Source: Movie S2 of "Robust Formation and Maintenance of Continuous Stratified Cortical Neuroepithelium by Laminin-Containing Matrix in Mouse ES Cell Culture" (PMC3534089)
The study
The authors grow mouse embryonic stem cells as floating aggregates that differentiate into cortical neuroepithelium, and test what extracellular matrix proteins, chiefly laminin with entactin, do to the tissue's structure.

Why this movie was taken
It follows single neural progenitors in living aggregates grown in chemically defined medium with the Wnt inhibitor IWP2 and laminin/entactin. Rosa26::membrane-GFP cells (green, cell membranes) were mixed with unlabelled EB5 cells, so only some cells are visible. Two-photon stacks (2 µm steps, typically 25 sections) were taken every 7 min over about days 7.5–8.8, with the aggregate fixed in 50% Matrigel. The opening frame overlays green on a grey transmitted-light-like image, without a clock; the last shows green on black with magenta dots, a 15 µm scale bar, a clock and a colour bar labelled Time. The dots probably mark followed cells; their exact colour code, how the views are joined and the clock's zero are not stated.

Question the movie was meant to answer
How do individual progenitors and their cell bodies behave over time within the neuroepithelium?

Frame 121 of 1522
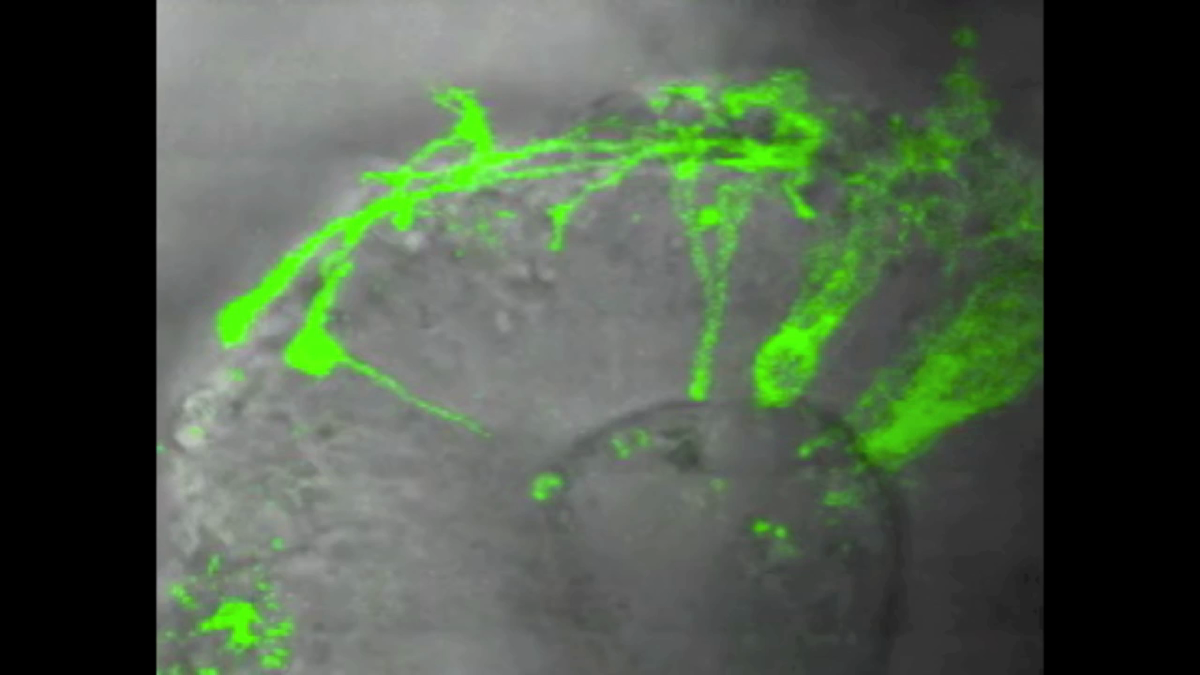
This is a cortical neuroepithelium grown from mouse ES cells. Its progenitors should be polarised, with an apical end anchored by junctions at an inner lumen and a basal process reaching the outer surface, where laminin/entactin can support a basement membrane. In embryonic cortex, the nucleus of such a cell shuttles within this elongated shape: basal for S phase, apical for mitosis (interkinetic nuclear migration). The movie asks whether cell bodies here do the same. Membrane-GFP marks only some cells, so individual shapes stand out from unlabelled neighbours, and the bulge in each outline stands in for the nucleus.

The tissue already looks apicobasally organised. Labelled cells run radially from the border of a rounded cavity, probably the lumen, toward the outer margin. One has a swollen cell body beside the cavity; a thin neighbour touches the same border with no obvious bulge there, so its nucleus probably lies elsewhere. Nearer the outside, a cell body sends a fine process toward the cavity and a thicker one outward, consistent with a progenitor whose nucleus is basal, or a young neuron still keeping its apical process. Other processes run along the outer margin, possibly from early neurons or bent basal processes. No motion or division can be judged yet.

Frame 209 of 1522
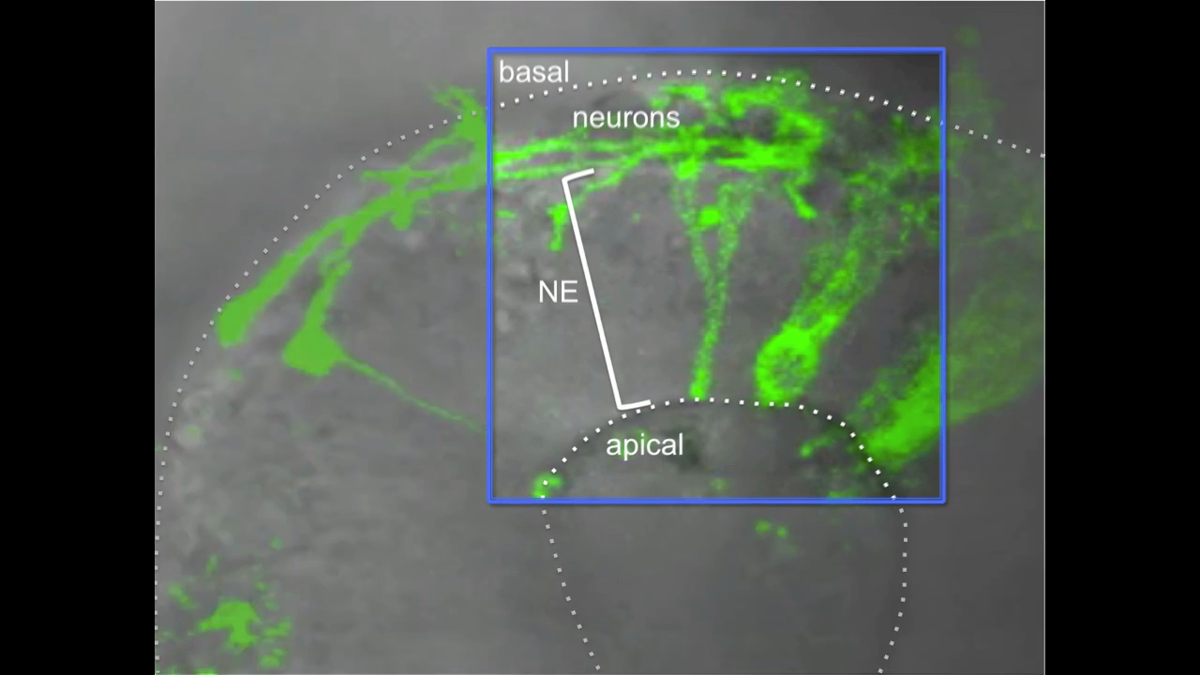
The cells have not moved or changed shape: this is the same moment, now with the authors' labels, so it says nothing yet about nuclear migration. The labels do settle the tissue's polarity. The cavity border is apical, the outer margin is basal, and the neuroepithelium (NE) spans the zone between the cavity and a thin neuronal layer beneath the outer surface. The processes running along that margin are therefore more likely to belong to neurons than to be bent basal processes, the alternative I left open.

This layering resembles early embryonic cortex, where progenitors divide at the apical surface and their neuronal daughters settle basally. A progenitor's basal process would have to cross the neuronal layer to reach the outer matrix. The boxed region includes the thin cell touching the apical border and its neighbour with the apical cell body, whose membrane outlines a rounded, darker interior, probably mostly nucleus. That swelling could mean approaching mitosis or a recent division; only later frames can tell.

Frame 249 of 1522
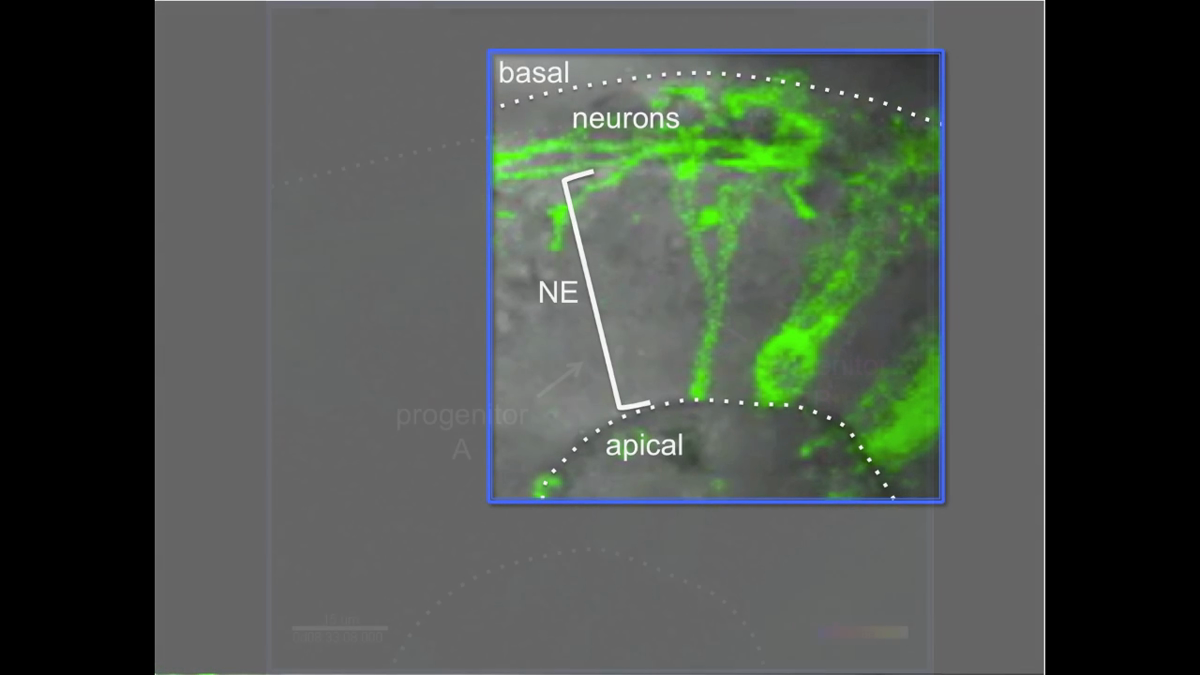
The tissue has not changed: the cells in the boxed region keep the same outlines and positions, and only the surroundings fade as an enlarged time-lapse view begins to appear. Nothing here bears on nuclear movement yet.

The faint incoming labels show that the authors will follow at least two progenitors. If the new view is an enlargement of this box, progenitor A is probably the thin cell on the apical border, and the second is probably its neighbour with the apical cell body. They make a useful pair because they appear to be caught at different points in the cycle.

The thin cell's apical stem splits into two arms toward the neuronal layer. Because the label is in the membrane, these arms could be the two sides of a basal cell body, which would suit a nucleus far from the lumen. They could equally be a branched basal process or two overlapping cells.

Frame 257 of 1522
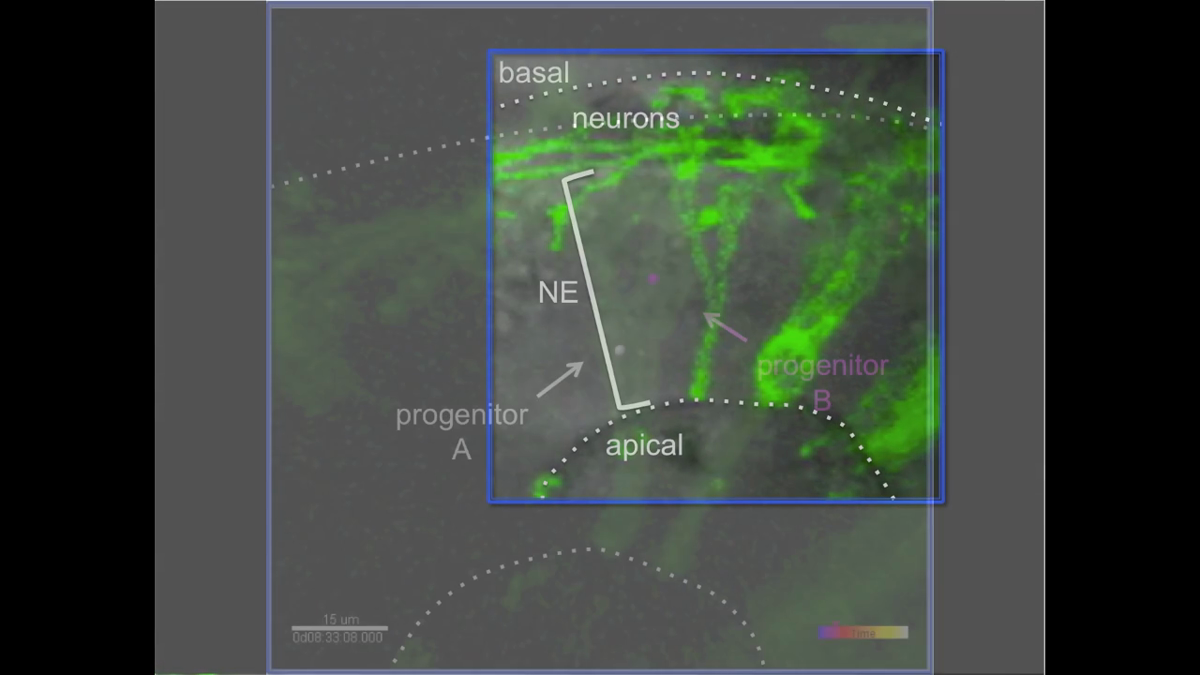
The neuroepithelium has not visibly moved, because this is still a cross-fade between two views. What is new is where the two followed progenitors lie: both marks sit well away from the lumen. If they mark cell bodies, A's is a little under halfway from the apical to the basal border and B's about three-fifths of the way, roughly 30 and 40 µm from the lumen by the scale bar. Neither cell would then be in apical mitosis. Both could be in G1, S or G2, since position alone does not fix the phase.

This weakens my earlier pairing: neither mark lies at the lumen, so B cannot simply be assumed to be the neighbour with the apical cell body, unless its body has moved between the two views. Faint processes from the incoming view reach the apical border, which would fit progenitors staying attached there while their nuclei lie deeper, but I cannot yet link them to A or B.

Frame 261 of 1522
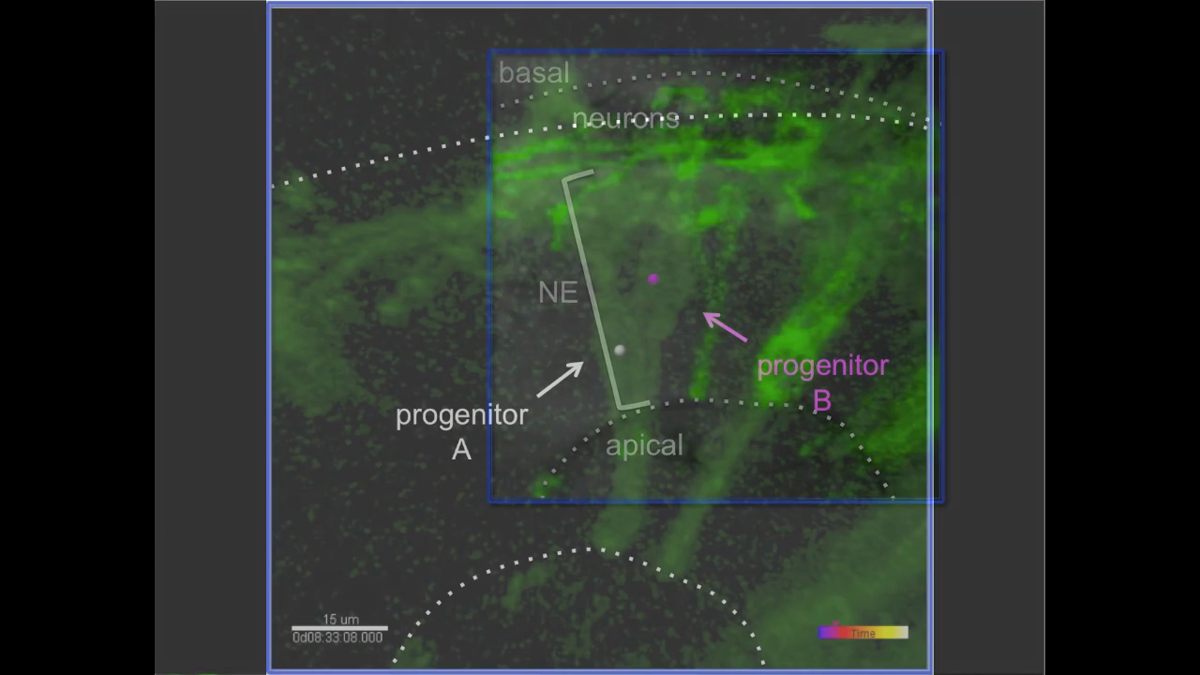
The progenitors have not moved: the clock holds at 0d08:33:08 while the second view replaces the first. That view now shows their anatomy more clearly. Both marked positions lie in or at the edge of one labelled column, which stands on the apical border as a narrow stalk and widens basally, with A's mark about 12 µm closer to the lumen than B's. Such a shape fits progenitors keeping slender apical processes while their cell bodies sit deeper, at staggered heights. A and B could be sister cells or unrelated neighbours with bundled processes; the merged membrane signal cannot separate these.

The process I could not link to A or B last time is probably this shared stalk. A second labelled process beside it also reaches the border, without an obvious apical swelling. It may be the neighbour that had an apical cell body, but the match between views is uncertain, so I would not read this as basal nuclear migration.

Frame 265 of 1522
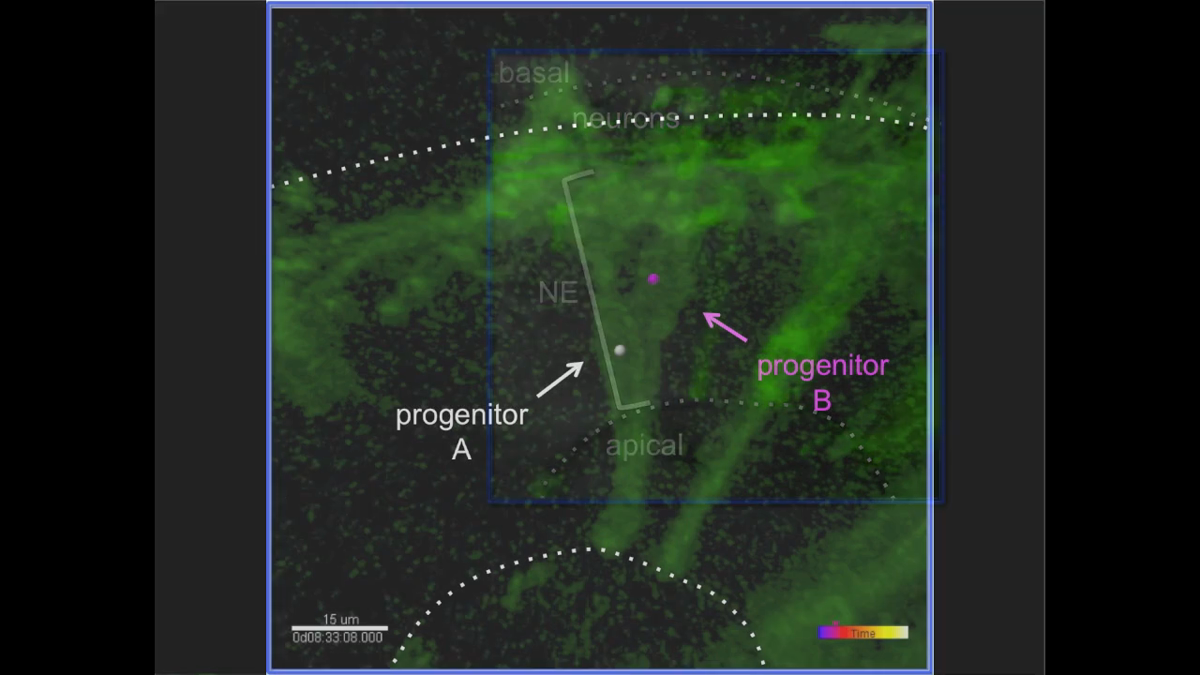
The progenitors have not moved. The clock still reads 0d08:33:08, and the changes come from the first view fading out, so there is still no evidence for or against nuclear migration.

The incoming view does separate the tissue better. The second labelled process stays slim where it meets the lumen and thickens farther basally, toward the neuronal layer. That fits another progenitor, or a small bundle, attached apically with its cell bodies held deeper, like the column marked A and B. The brightest patch midway along it is fading with the first view, so at least part of that signal is the earlier neighbour's apical cell body overlaid here, not a bulge in this process.

Some labelled membrane also projects past the drawn basal outline. It could be neurites or basal processes extending toward the surrounding Matrigel, or cells at another depth merged into the projection; a still moment cannot decide.

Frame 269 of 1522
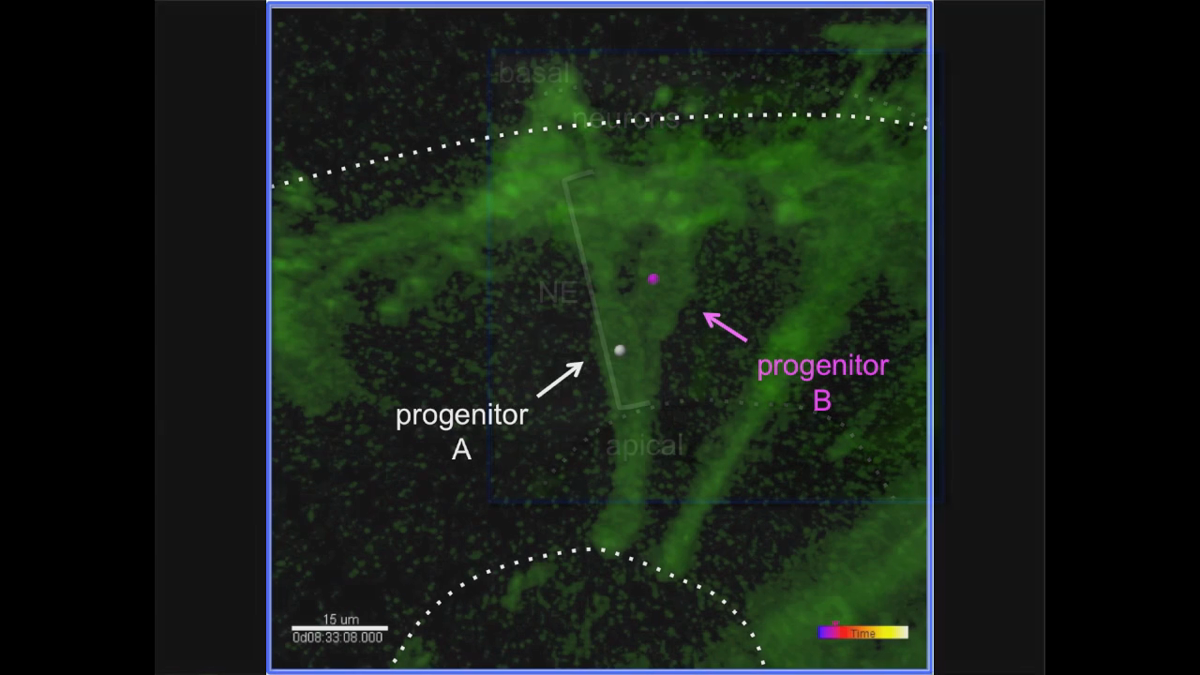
The progenitors still have not moved: the clock stays at 0d08:33:08 and the first view has almost faded out, so nuclear migration remains untested.

With less overlay, the marked column looks like a single stalk at the lumen that parts basally into two arms around a dark gap, with B's mark at the edge of that gap and A's lower, near where the column is still undivided. Because only membrane is labelled, the gap could be the inside of B's cell body, or simply unlabelled tissue between two cells whose apical processes run together. The second process has lost most of its bright patch and now runs slim from the lumen, widening basally, which supports reading that patch mainly as overlay.

The membrane projecting past the basal outline persists, so it belongs to the time-lapse tissue, as does the dense labelled band beneath the outline, probably neurites and basal processes in the neuronal layer.

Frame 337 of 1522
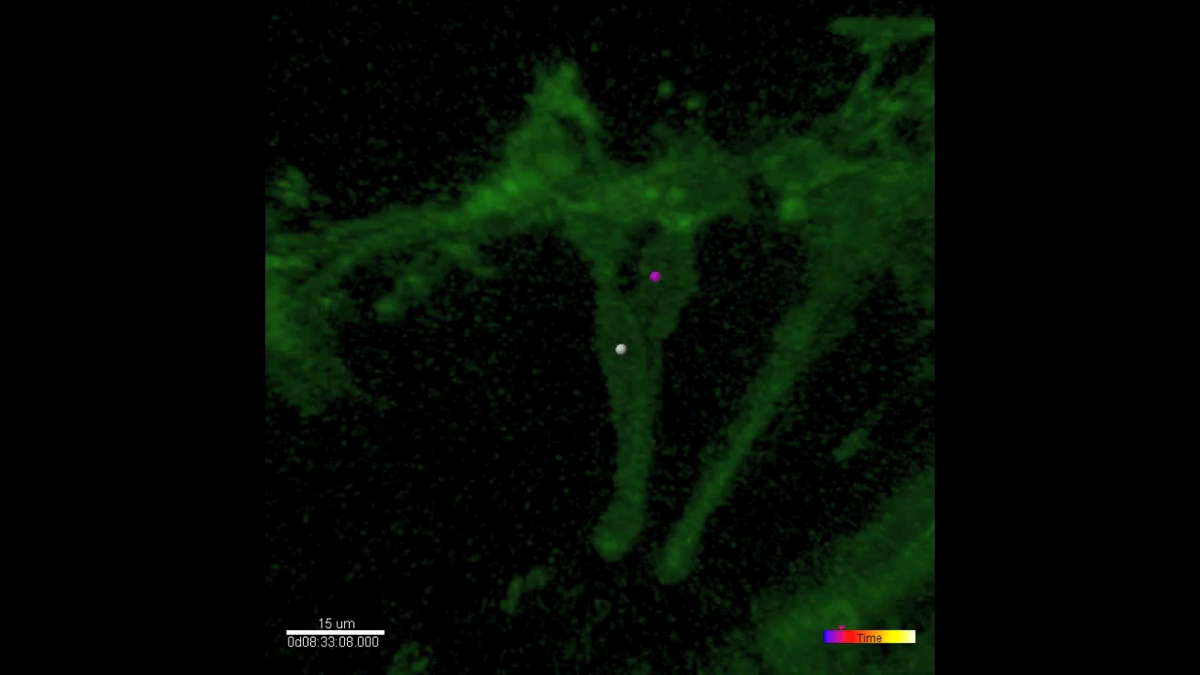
The progenitors have not moved: the clock still reads 0d08:33:08, and only the overlay and labels have gone, so nuclear migration remains untested.

The clean view favours two cells side by side over one cell with a hollow outline. B's mark lies in the wider arm of the column, beside the small dark gap rather than in it, and A's lies on the opposite side, below the other arm. A faint darker seam between the two marks hints at a boundary. The gap is therefore more likely unlabelled tissue between A's basal process and B's cell body than the inside of B, as I had allowed. Toward the lumen they merge into one stalk ending in a slightly widened foot, perhaps their bundled apical endfeet.

The second process now lacks its bright patch, confirming that it was mainly overlay. This is the baseline for later movement: A about 30 µm from the lumen, B a little over 40.

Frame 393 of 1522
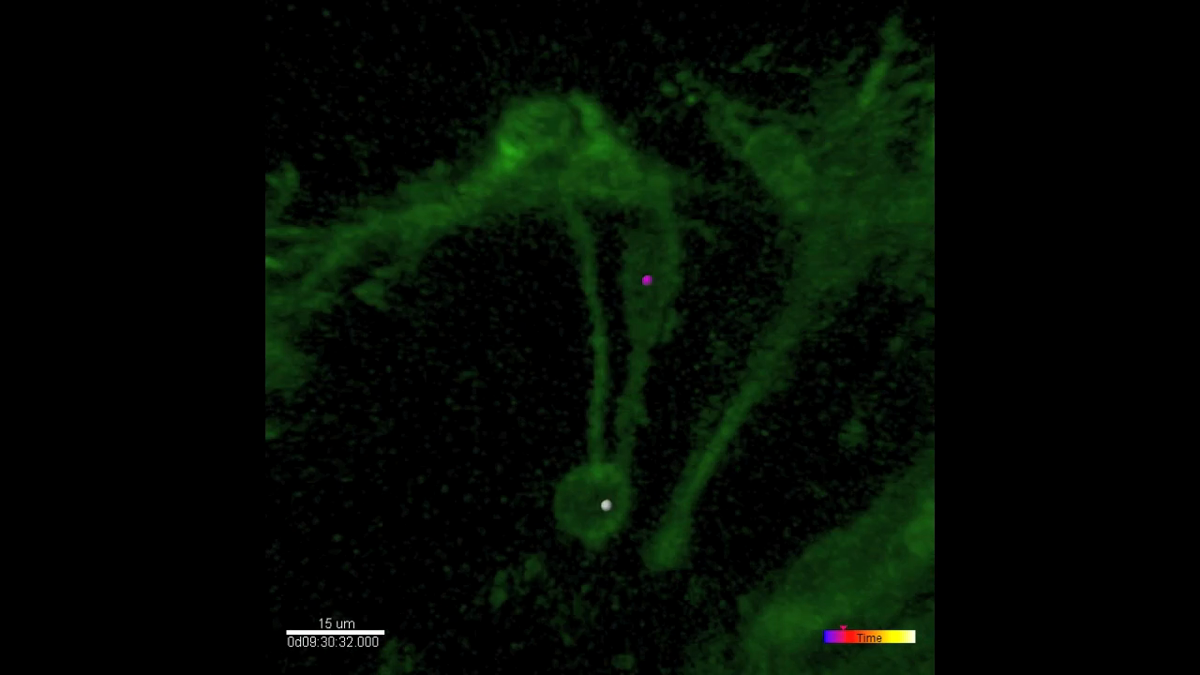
Progenitor A has moved its cell body to the lumen and rounded up, the apical half of interkinetic nuclear migration. In about 57 minutes its marked position travels roughly 24 µm apically, from about 30 µm to within about 6 µm of the border. Most of that shift comes in the first half hour (about 0.5 µm/min), as a spindle-shaped swelling slides down the stalk; the body then becomes a sphere about 11 µm across. A was therefore probably in G2 at baseline and is now in or near mitosis, though no DNA marker shows this and it has not divided. In embryonic cortex, dynein pulling the nucleus toward the apical centrosome drives this run, and actomyosin tension rounds the cell.

A keeps a thin basal process to the neuronal layer. B stays within a few micrometres of its start, so the tissue is not simply shifting apically. The separated processes confirm two cells.

In the neuronal layer, the projecting membrane folds back as neighbouring labelled cells draw apart.

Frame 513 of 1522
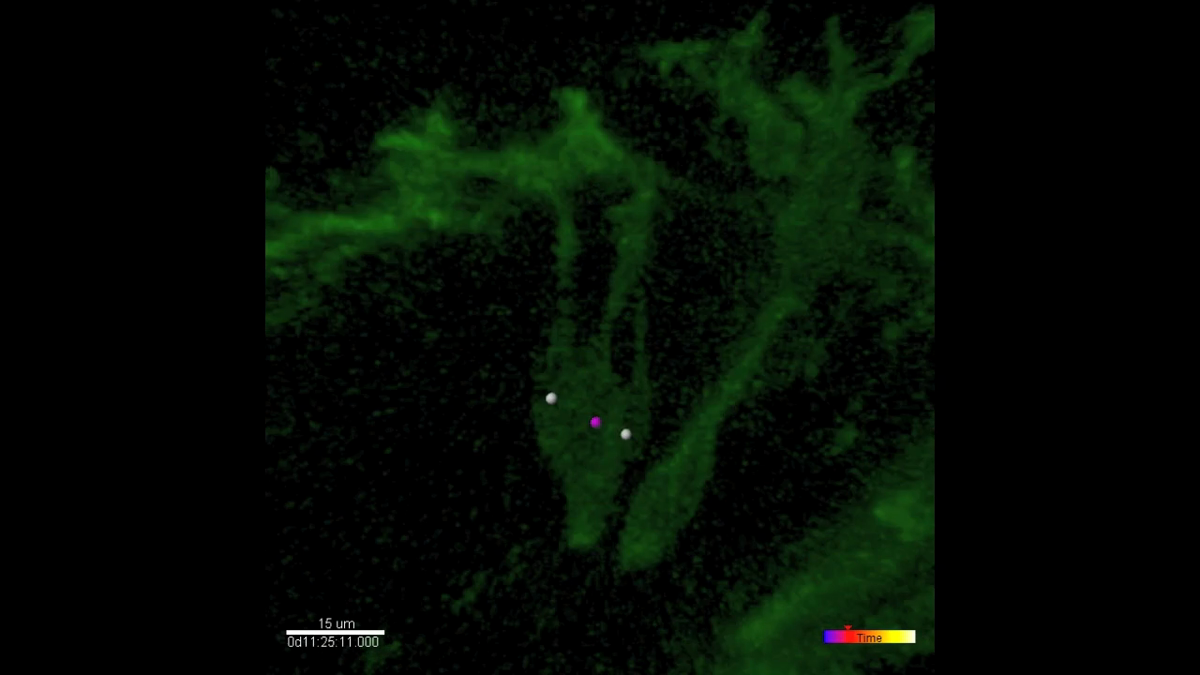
Progenitor A divides at the lumen within about 15 minutes, confirming that its rounding was mitotic. The daughters first lie side by side along the border, so the cleavage plane stood roughly perpendicular to it. Both then elongate, taper to a shared apical foot and move basally 11–16 µm over 100 minutes, slower than A's descent. One keeps A's basal process, which never disappeared during mitosis; the other puts out a short stub at 10h06 that becomes a thin strand beside B, probably a regrown basal process. The process-keeping daughter gets farther (about 24 against 19 µm by 11h25), as in mouse cortex, where the inheriting sister moves basally sooner (PMC4309187). Both look like progenitors so far, but shape alone cannot settle fate.

B barely moves until about 10h28, then descends some 18–20 µm in under an hour, initially near 0.5 µm/min, passing between the daughters. They had begun rising before B moved, so B's arrival cannot have started their ascent, although crowding may contribute later.

The neighbouring column repeats the sequence: one of its cells swells, rounds at the lumen by 11h03 and by 11h11 shows two rounded lobes side by side on the border with membrane between them, so it divides too, then re-elongates.

